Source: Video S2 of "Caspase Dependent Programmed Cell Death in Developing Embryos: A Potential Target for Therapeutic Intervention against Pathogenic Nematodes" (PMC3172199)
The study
The authors cut up adult female Setaria digitata, a filarial worm of cattle, to release the embryonic stages (eggs and microfilariae, the first larval stage). They culture these with various compounds and use flow cytometry and microscopy to test whether and how they die.

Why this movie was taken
Motility of microfilariae was scored under an inverted microscope as a marker of viability. This is the middle of three movies: untreated control, 6 h and 24 h of Plumbagin, a compound known to induce apoptosis in other cell systems. Here the treatment is 10 µM for 6 h (the caption prints "10 µm"). Culture was at 37°C in RPMI-1640 with 10% serum. Single panel, transmitted light, no fluorescent marker; colours carry no label information. The suspension contains microfilariae and eggs; nothing is labelled in the frames. 461 frames; frame interval, playback speed, magnification and scale are not given, and no clock is printed.

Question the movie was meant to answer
How much, and in what way, do the microfilariae move after 6 h in Plumbagin?

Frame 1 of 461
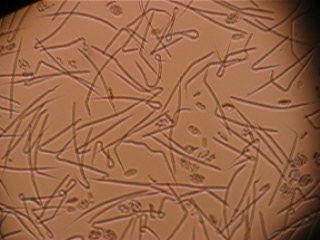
The slender threads are Setaria microfilariae, first-stage larvae released from the mother's uterus, and the small oval or granular bodies among them are probably eggs and earlier embryos. In nematodes generally, motor neurons drive longitudinal body-wall muscles on opposite sides to shorten in alternation, working against a pressurised body cavity and an elastic cuticle. The resulting bends make a healthy microfilaria thrash and coil almost continuously. That takes ATP, coordinated nerve signals and an intact body wall, so movement is a useful but indirect sign of viability. Plumbagin is a naphthoquinone that in other cells generates reactive oxygen species and damages mitochondria. The movie asks how much of this motor output survives 6 h of exposure.

At this moment the larvae keep their slender outlines, with no widespread fragmentation, so any loss of function has not yet destroyed the body. Many lie straight or gently bowed, while others are sharply kinked or folded into hairpins, and few show a smooth series of waves. Such postures could mean stiffening or weak, poorly coordinated muscle activity, but living larvae also pass through tight bends as they thrash. A single frame cannot separate these, nor distinguish paralysis from death; the following frames must show which bends change.

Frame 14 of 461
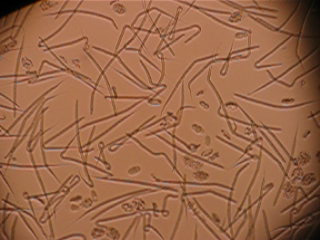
Some microfilariae still drive their body-wall muscles after 6 h in Plumbagin, so the population is not uniformly paralysed. A larva on the right, sharply folded at first, opens its bend into a wide angle. Nearby, a free body end folds down against its neighbours, then swings back out, and in the upper centre a closed loop relaxes into an open hook. The eggs and many larvae share one small shift, from drift of the field, but these bends change relative to them, so flow alone is a poor explanation. Pushing by entangled neighbours could still contribute.

Activity is uneven: many larvae keep the same kink or bow throughout. The movers mostly flex at one hinge or one end, with few waves running down the body. This probably reflects reduced or poorly coordinated neuromuscular drive, perhaps from energy loss or oxidative damage, which this movie cannot show. Larvae still over this short interval may be resting, paralysed or dead.

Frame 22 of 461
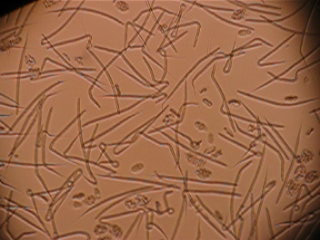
Alternating contraction of opposing body-wall muscles survives in at least one microfilaria. The active larva beside the motionless teardrop loop starts with one end bent sharply to one side, sweeps it through a nearly straight posture, then bends it the other way. The earlier bend flattens as the opposite one forms closer to the tip. Such a reversal is hard to explain by elastic recoil, and the neighbouring loop and hairpin keep their shapes, which argues against flow. In nematodes generally, this requires muscle on one side to shorten as the other side relaxes, so some neural coordination probably persists.

Just below, a thin body end swings out and returns; elsewhere, the end of a bowed larva kinks into a hook, and the upper hooked larva opens further. These movements remain mostly local and carry no larva clearly forward, while many others stay still. Reduced energy supply or damaged signalling could restrict them, but so could entanglement.

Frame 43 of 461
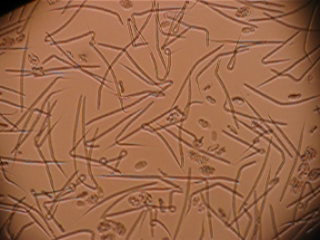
Several microfilariae repeat bends, which strengthens the case for live muscle: a passive larva might spring back once, but repeated flexing needs renewed contraction. At the left, an otherwise almost still, straight larva hooks its tip, partly opens it, hooks it again and then straightens. The upper hooked larva opens into a wide angle and then folds its end down again, while nearby eggs keep their arrangement apart from slight drift.

Bending is not always fixed at one hinge. A larva near the first shows a sharp lower kink that later flattens, leaving that stretch straight while its upper bend persists. This suggests that muscle at different body levels can still be recruited, although no clear travelling wave appears. In the centre, a rounded fold sharpens into a V.

The teardrop loop and many neighbours hold their shape. The drug may have impaired larvae unequally, but the movie cannot show why, and some may only be resting or trapped.

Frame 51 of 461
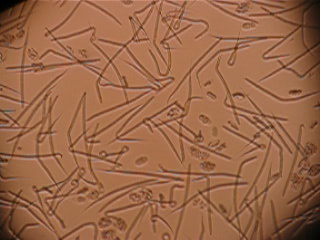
Muscle recruitment in the active larvae comes in brief steps followed by holding. One long, nearly straight larva on the left abruptly bows into a kink in its lower half as its upper end comes to lie against its neighbour, and it then keeps that shape. Sustained muscle tone or simple inactivity could hold the bend, and contact with the neighbour may help.

Beside it, a folded body end swings from sideways to upright while a hairpin lower down opens, so flexion and relaxation occur at different body levels. The straight larva at the far left appears to hook its tip again. In the lower centre, an angular bend flattens into a shallow S, and the upper hooked larva rounds its right-angled end into a curl. These gentler curves suggest that the body wall can still bend over longer stretches, so the kinks are not all fixed stiffness.

The teardrop loop and nearby eggs barely change, and I see no sustained propulsive wave. Impaired coordination remains possible, but crowding could also limit movement.

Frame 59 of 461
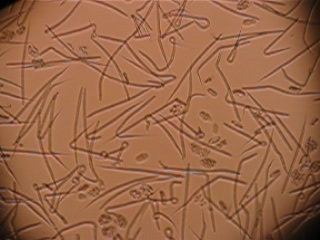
One microfilaria now contracts opposing muscle at neighbouring body levels, but its bends stay where they form. The long larva at the right begins as a single bow. From about frame 53 its free end swings toward the nearby eggs as an opposite bend forms partway along, making an S. This new bend then holds its place, while the original trough beside it keeps its position and later flattens. The eggs barely move, so flow is an unlikely cause. In a swimming wave the bend would pass along the body; here contraction at one level and relaxation at the next work as fixed hinges and give little net progress. Muscle on both sides is usable, but its recruitment is probably poorly sequenced along the body.

Elsewhere, the upper hooked larva curls its end into a closed loop, while the U-shaped larva beside it opens. The far-left tip and a kinked larva on the left straighten, whereas the shallow S in the lower centre becomes angular again. Such reversals argue against permanent stiffening in these larvae. The teardrop loop and many others remain still, so activity is still uneven.

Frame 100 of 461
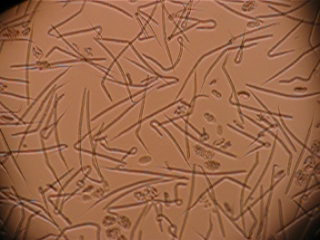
Active microfilariae continue to flex in short bouts, at several body levels and at different rates, so 6 h of Plumbagin has left usable muscle drive in this part of the population. In the centre, a larva folded into a narrow V opens quickly to a wide angle and then holds it. Its neighbour extends a free end, then rounds it back into a hook. At the lower right, a larva's sideways-bent end rises more gradually and turns the opposite way near the tip while a deeper bend remains, so opposing muscle is probably recruited separately along the body.

The far-left larva again hooks, straightens and re-hooks its tip. A body end above the teardrop loop also ripples briefly before straightening, and the earlier S-shaped larva returns to a single bow. None of these bends propels its larva clearly forward. Weak or poorly timed drive could explain that, but so could crowding. The teardrop and many others hardly change, which still does not establish paralysis or death.

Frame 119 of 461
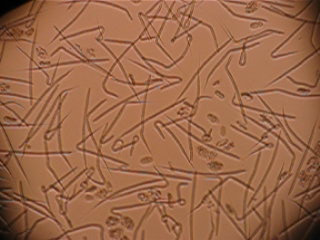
Several microfilariae complete full bend cycles in this interval, so opposing body-wall muscles remain usable on both sides of their bodies. The long larva at the right, sagging as a trough at first, flattens and then arches the opposite way while the nearby eggs only drift slightly. Elastic recoil could straighten it, but the reversal probably needs fresh contraction on the other side.

In the centre, a wavy body end tightens stepwise into a closed loop and holds it. In the upper centre, a hairpin end unfolds to roughly a right angle, and the far-left larva curls its tip again before straightening. A looped larva on the left repeatedly swings its free end up and down. These larvae change posture at unrelated times and in different directions, which fits separate neuromuscular drive better than a shared current.

Bending is still mostly confined to one end, without clear forward progress. The teardrop loop and many neighbours stay still, so the uneven activity persists; crowding remains a possible cause alongside drug-impaired coordination.

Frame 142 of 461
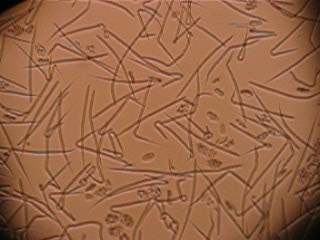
Active larvae keep reversing and releasing their bends, so the muscle drive seen earlier is sustained and these postures are not locked. The long larva at the right swings from its arch back to a trough by about frame 130, completing a return cycle that fits renewed contraction of the opposite body wall. In the centre, the closed loop opens stepwise into an angular fold, so its earlier hold was not permanent stiffness. On the left, a larva bows into a kink, holds it briefly, then straightens beside its neighbour.

Above the teardrop loop, a larva's free end forms an S over several frames, then folds sharply; its far part fades and stays faint, probably because it tilts out of the focal plane. Opposing bends held at once suggest that muscle at several levels on both sides of this body still responds to its nerves. The teardrop tilts and narrows as its neighbour moves, perhaps pushed rather than active. Many larvae remain still, and I see no clear forward travel; uneven drug effects and crowding both remain possible.

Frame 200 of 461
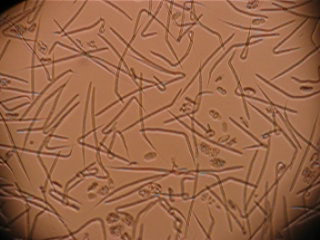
Opposing body-wall muscles in the active microfilariae keep contracting and relaxing in cycles, with no sign that the movers are tiring over this interval. The far-left larva, straight at first, hooks its tip, holds it, straightens and curls it again, so the same local muscle group is probably being re-excited after each rest. Beside it, an angular larva opens almost straight, then refolds stepwise until its body end doubles back sharply.

In the centre, the narrow V opens as its short arm swings outward, and a bend then sharpens nearer the opposite end. That fits recruitment moving to another body level, although overlapping bodies make the outline hard to follow. The larva above the teardrop loop seems to release its sharp fold into a shallow bow.

Eggs shift only slightly, so current is an unlikely driver. Many larvae, including the long one at the right, largely keep their shape, and no mover clearly advances; crowding and impaired coordination both remain possible.

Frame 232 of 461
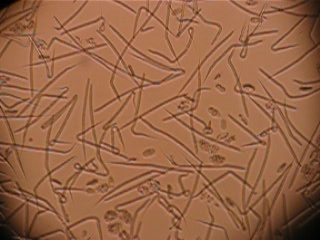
Several microfilariae release held bends in this interval, so their body-wall muscles can still let go as well as contract. At the lower right, a larva with an angular fold straightens quickly and stays straight. Two larvae in the lower centre flatten more gradually, one from an angular arch and the other from a shouldered curve, and both end nearly straight. Nearby eggs shift only slightly, so current is unlikely. Straightening alone is weaker evidence of drive than a reversal, because the elastic cuticle and pressurised body cavity can recoil once muscle relaxes.

Renewed contraction shows elsewhere. A looped body end at the lower right opens, briefly curls again, then leaves the spot beside a small oval body, or passes out of focus. A vertical larva in the centre turns its lower end into a new hook, and the neighbour of the straightened larva kinks and recovers. Muscle thus switches on and off independently in different animals. Many others stay still, and drug-impaired drive still cannot be separated from rest or crowding.

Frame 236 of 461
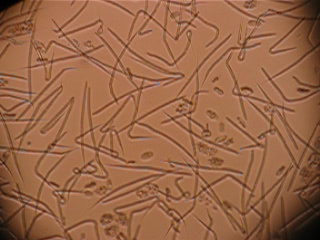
Neighbouring microfilariae switch muscle on and off within only a few frames. On the left, a long, gently bowed larva deepens its curve step by step into an obtuse angle, swinging its upper end outward. Body-wall muscle on the inside of the bend is probably shortening while the opposite side yields. The larva crossing it does the reverse, its lower kink flattening into a shallow bow. Because the two overlap, one may partly push the other, so these changes are not fully independent evidence of drive.

Close by, the far-left larva unrolls its hooked tip almost straight, another release in its repeated cycle. In the upper centre, a larva's angular end rounds into a smooth hook, so that stretch of body wall remains pliable.

Eggs and still larvae share only a small drift, too little to explain these shape changes. The movements remain flexions in place, and many larvae hold their posture, so the uneven activity persists.

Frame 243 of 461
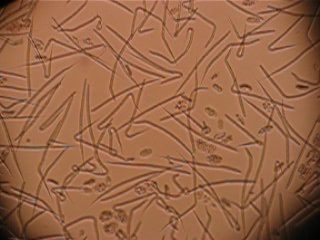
Several microfilariae release bends they had been holding, so muscle tone in these animals is still adjustable. On the left, the larva that had just deepened into an obtuse angle reopens stepwise into a shallow bow while the oppositely curved larva crossing it largely keeps its shape. That makes a push from this partner less likely, and shows that the angle was not a fixed kink.

The quickest release is at the lower right, where an angular larva swings its drooping end up within a few frames and becomes a long, gentle arch. The body wall thus bends smoothly over much of its length. Elastic recoil after relaxation could account for both openings.

Fresh contraction is better supported where a nearby upright larva, previously almost straight, kinks its upper end, and where a hook in the centre draws its free arm toward its body. Above the teardrop loop, the active free end forms a V. Eggs mostly just drift, many larvae hold still, and no mover clearly advances.

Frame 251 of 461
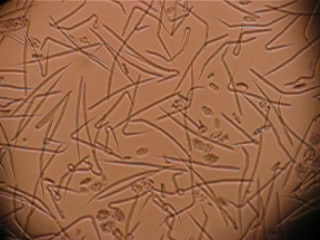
Active microfilariae continue to relax some bends while contracting others, so 6 h of Plumbagin has still not frozen them. At the lower right, a kinked larva swings its lower end outward over several frames until that stretch lies almost in line with the rest of its body. Above the teardrop loop, the active larva opens its V into a shallow, wide trough just as readily. Elastic recoil after relaxation could explain both openings.

Renewed contraction is more likely where bends form. The far-left larva hooks its straight tip yet again late in the interval, and a nearly straight larva in the upper centre acquires an obtuse kink, though a neighbour's end touching that spot may have pushed it. At the right edge, a free end appears to swing across a dark oval body that stays put, arguing against flow.

The teardrop loop and many neighbours hold their shape, and no mover clearly advances, so the activity remains local and uneven.

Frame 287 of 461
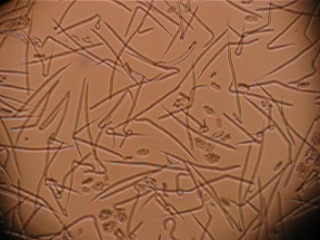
Opposing body-wall muscles still complete reversals in the active microfilariae, so 6 h of Plumbagin has not ended their alternating drive. The long larva at the right, a trough at first, flattens by about frame 267 and then arches the opposite way, repeating its earlier cycle and holding the new bend. Nearby eggs only drift, so renewed contraction explains this better than recoil or flow.

A larva just below the teardrop loop has kept a sharp kink near one end since the first frame; between about frames 275 and 284 it gradually straightens. A long-held fold is therefore not necessarily fixed damage, although relaxation with elastic recoil, or a push from its moving neighbour, could open it.

In the centre, a looped larva swings its folded arm gradually from pointing down to pointing sideways, and the turn at its other end closes into a tight ring. The far-left larva straightens its hooked tip quickly, then rests, while a tight ring below it holds before opening late. Contraction rates and rest periods thus differ between animals. At the lower right, a smooth arch sharpens into a peak, so an angular bend can be an active posture. The teardrop loop and many neighbours barely change, and no mover clearly advances.

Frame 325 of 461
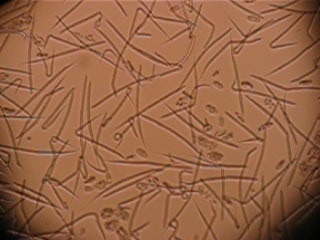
Opposing body-wall muscles keep cycling in the active microfilariae. The long larva at the right, arched at first, flattens and then sags into a trough, completing another return swing. Nearby eggs only drift together, so this reversal again favours renewed contraction over flow or recoil. Close to it, a larva folded into a V bends its short free arm away between about frames 301 and 312 and then restores it, while the fold itself hardly changes. Muscle beyond a held fold can therefore still work.

The strongest local folding is on the left, where a larva's wavy end, lying beside several eggs, gathers stepwise into a narrow, downward-pointing hairpin. Muscle on the inside of that fold is probably shortening progressively. Nearby, an angular larva straightens, kinks again late and then straightens, while the small loop below it opens. In the centre, the ringed larva keeps its ring as its straighter part turns upward within a few frames.

The peak noted at the lower right smooths back into an arch late, confirming that it was not fixed stiffness. Many larvae still hold their shape and none clearly advances, so the movers bend deeply but largely in place; crowding and poor coordination both remain possible.

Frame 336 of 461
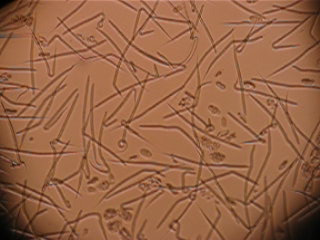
Active microfilariae contract and release their body-wall muscles quickly in this short interval, and neighbours run on different timing. At the lower right, a nearly straight larva lifts its free end, holds the bend, then straightens again. The larva just below sharpens from an arch into a peak early and keeps it. Beside them, one upright larva unhooks its tip while its neighbour gains an obtuse kink. Nearby eggs only drift together, so separate neuromuscular drive fits better than flow, though contact could contribute.

In the upper right, a larva opens from a V almost straight, sags again, then straightens. This return bend needs more than a single elastic recoil. In the centre, a long, straight larva angles late, its end section turning nearly level, while the tight ring nearby persists. The long larva at the right flattens from its trough but has not yet reversed.

Many others hold their shape and none clearly advances, so brief, local flexing in place still dominates.

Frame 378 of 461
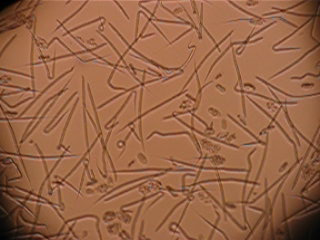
The active microfilariae still recruit muscle in short stretches, now including a body end that takes on several bends at once. In the centre, a larva that curves as a shallow bow for most of the interval gathers its free end late into small alternating crooks. Both sides of its body wall are probably contracting in neighbouring segments, but this gives no clear progress.

Just above, an angled larva first opens almost straight, then steadily refolds into a deeper, rounded hook, a release followed by renewed contraction. On the left, two bent larvae straighten rapidly at the start, and another end hooks briefly before opening. Late on, a larva near the tight ring unfolds and swings its end down beside an egg, which turns at about the same time. This suggests contact or local fluid drag, so larvae can move their surroundings.

The ring persists. The long larva at the right sags again without an intervening arch, so the flattening noted earlier was not the start of a reversal.

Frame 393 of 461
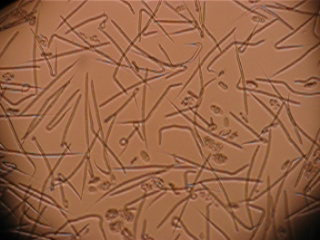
Body-wall muscle on opposite sides and at different body levels is still recruited over this short interval, and several active microfilariae now hold two opposing bends at once. In the centre, a long, nearly straight larva arches its upper part, then sharpens into a Z. The long larva at the right turns its single trough into an S by forming a shoulder behind it. Recoil would straighten these bodies, so fresh contraction is more likely, though overlapping neighbours may contribute to the Z.

The central larva with small crooks quickly replaces them with one downward bend and holds it, so its earlier muscle pattern was brief. On the left, a larva's tip hooks, opens, then appears to curl the opposite way, while an angular neighbour straightens within a couple of frames until it lies along the larva beside it. In the lower centre, a raised body end swings down into a shallow bend.

The tight ring persists, eggs mostly drift, and no mover clearly advances. Deep bending therefore still produces little travel, from crowding or poor coordination.

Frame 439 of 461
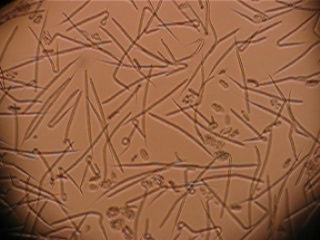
Some larvae that looked inert prove to be alive: a microfilaria kept folded into a small hook beside an egg since the first frame opens at about frame 415. Its slender end arches, points upward, curls back and finally extends almost in line with its body. These changes of direction need more than elastic recoil, so its muscle still works, although a neighbour's moving end lies close by and might have prompted it. Long stillness after 6 h of Plumbagin is thus not the same as paralysis.

At the right, the long larva returns from its S to a single trough, then flattens at about frame 434 and arches the opposite way, another full reversal. In the centre, the larva folded into a Z opens almost straight early, stays extended, then kinks its lower part into a broad angle, holds it and straightens again. Below it, the larva with the downward bend unfolds in steps until it lies almost straight, probably as its muscle relaxes and the pressurised body and cuticle help it extend.

The tight ring persists, while the teardrop loop's arms bow apart briefly and close again. Nearby eggs only drift slightly. No larva clearly travels, so local flexion beside stillness continues; drug effects and crowding remain inseparable.

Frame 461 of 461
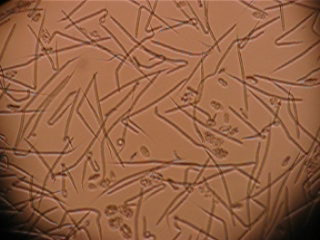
Body-wall muscle in the active microfilariae is still contracting and relaxing as the recording ends. The long larva at the right, arched at first, flattens and sags back into a trough by about frame 450, reversing once more. At the lower right, the long, nearly straight larva kinks one end upward early, holds it, then straightens, while the larva just below sharpens its arch into a peak and keeps it. In the left centre, an upright larva stays straight until late, then folds into an obtuse angle within a few frames. Recoil cannot make these new bends, so renewed contraction is likely, although contact could contribute.

Other animals release bends: a larva folded over an egg cluster appears to open into a long bow, and an upper-centre hook flattens late. The egg cluster barely shifts, so flow is a poor explanation.

The tight ring persists and no larva clearly travels. After 6 h of Plumbagin, motility thus survives as intermittent, mostly local flexing alongside many still animals. How much the drug has reduced it requires the untreated movie, and stillness alone cannot show death or apoptosis.

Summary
Microfilariae bend when body-wall muscles shorten on one side and yield on the other, working against a pressurised body and an elastic cuticle. After 6 h in Plumbagin this machinery still worked in part of the population. One larva reversed its bend by frame 22 and others flexed repeatedly by frame 43. The long larva at the right swung from trough to arch and back across frames 100–142, 251–325 and 428–450. At frames 53–66 it made an S, but its bends stayed in place instead of travelling. Activity came in bouts separated by holds and did not decline: about 2% of larval outline was vacated over any five frames in the first, middle and last third. Eggs mostly drifted together, so flow is a poor explanation.

Stillness was often long but not always final. A kink just below the teardrop loop lasted from frame 1 to about 275 before straightening, and a hook beside an egg lasted until about 415, then opened and waved its end.

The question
After 6 h in Plumbagin, many microfilariae move, mostly by intermittent bending of one end or one stretch of body, with long holds and no clear forward travel. Reversals show live muscle on both sides of the body. At least 41% of the larval outline seen in frame 1 stayed covered in nearly every frame; overlapping bodies inflate this figure, so it is not a count of still larvae.

The companion movies place this between two extremes. Untreated larvae bend and coil continuously, many with several smooth curves along one body, and about 16% of their outline is vacated from one frame to the next. After 6 h that takes about 180 frames. After 24 h I saw no larva clearly change shape, only the field shifting. The three recordings therefore show motility reduced at 6 h and apparently lost by 24 h. Frame intervals are not stated, and the untreated field is more crowded and deeper, so the factor is only indicative. Each condition is one field. Stillness cannot separate rest, paralysis and death, and nothing here reports apoptosis.

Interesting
1. Larvae still for hundreds of frames can resume movement, as the hook beside the egg does. Such animals may be resting, short of energy, or waiting for contact from a neighbour; the late movement is clear, its trigger is a guess. A motility score from a short view would miss them. Longer tracking, gentle touch and a viability dye would test this.

2. A V-shaped larva near the right edge keeps its fold throughout, yet bends its short arm at about frames 301–312 and then restores it. Muscle beyond the fold is therefore probably alive, and the fold itself may be sustained contraction, local muscle failure or a damaged body wall. I am confident of the persistence but unsure of the cause. Drug washout, muscle relaxants and electron microscopy of the folds could distinguish these.

3. Untreated larvae carry many smooth curves, whereas here most movers flex at one or two fixed hinges, and the traced S did not travel. Plumbagin may disturb the order in which muscle is recruited before it stops contraction, perhaps by limiting ATP: in cancer cells it lowers oxygen use and ATP production (PMC5773707). This is tentative, because body-wall stiffening could give the same hinges. Curvature tracking of isolated larvae over time, with ATP measured, would test it.

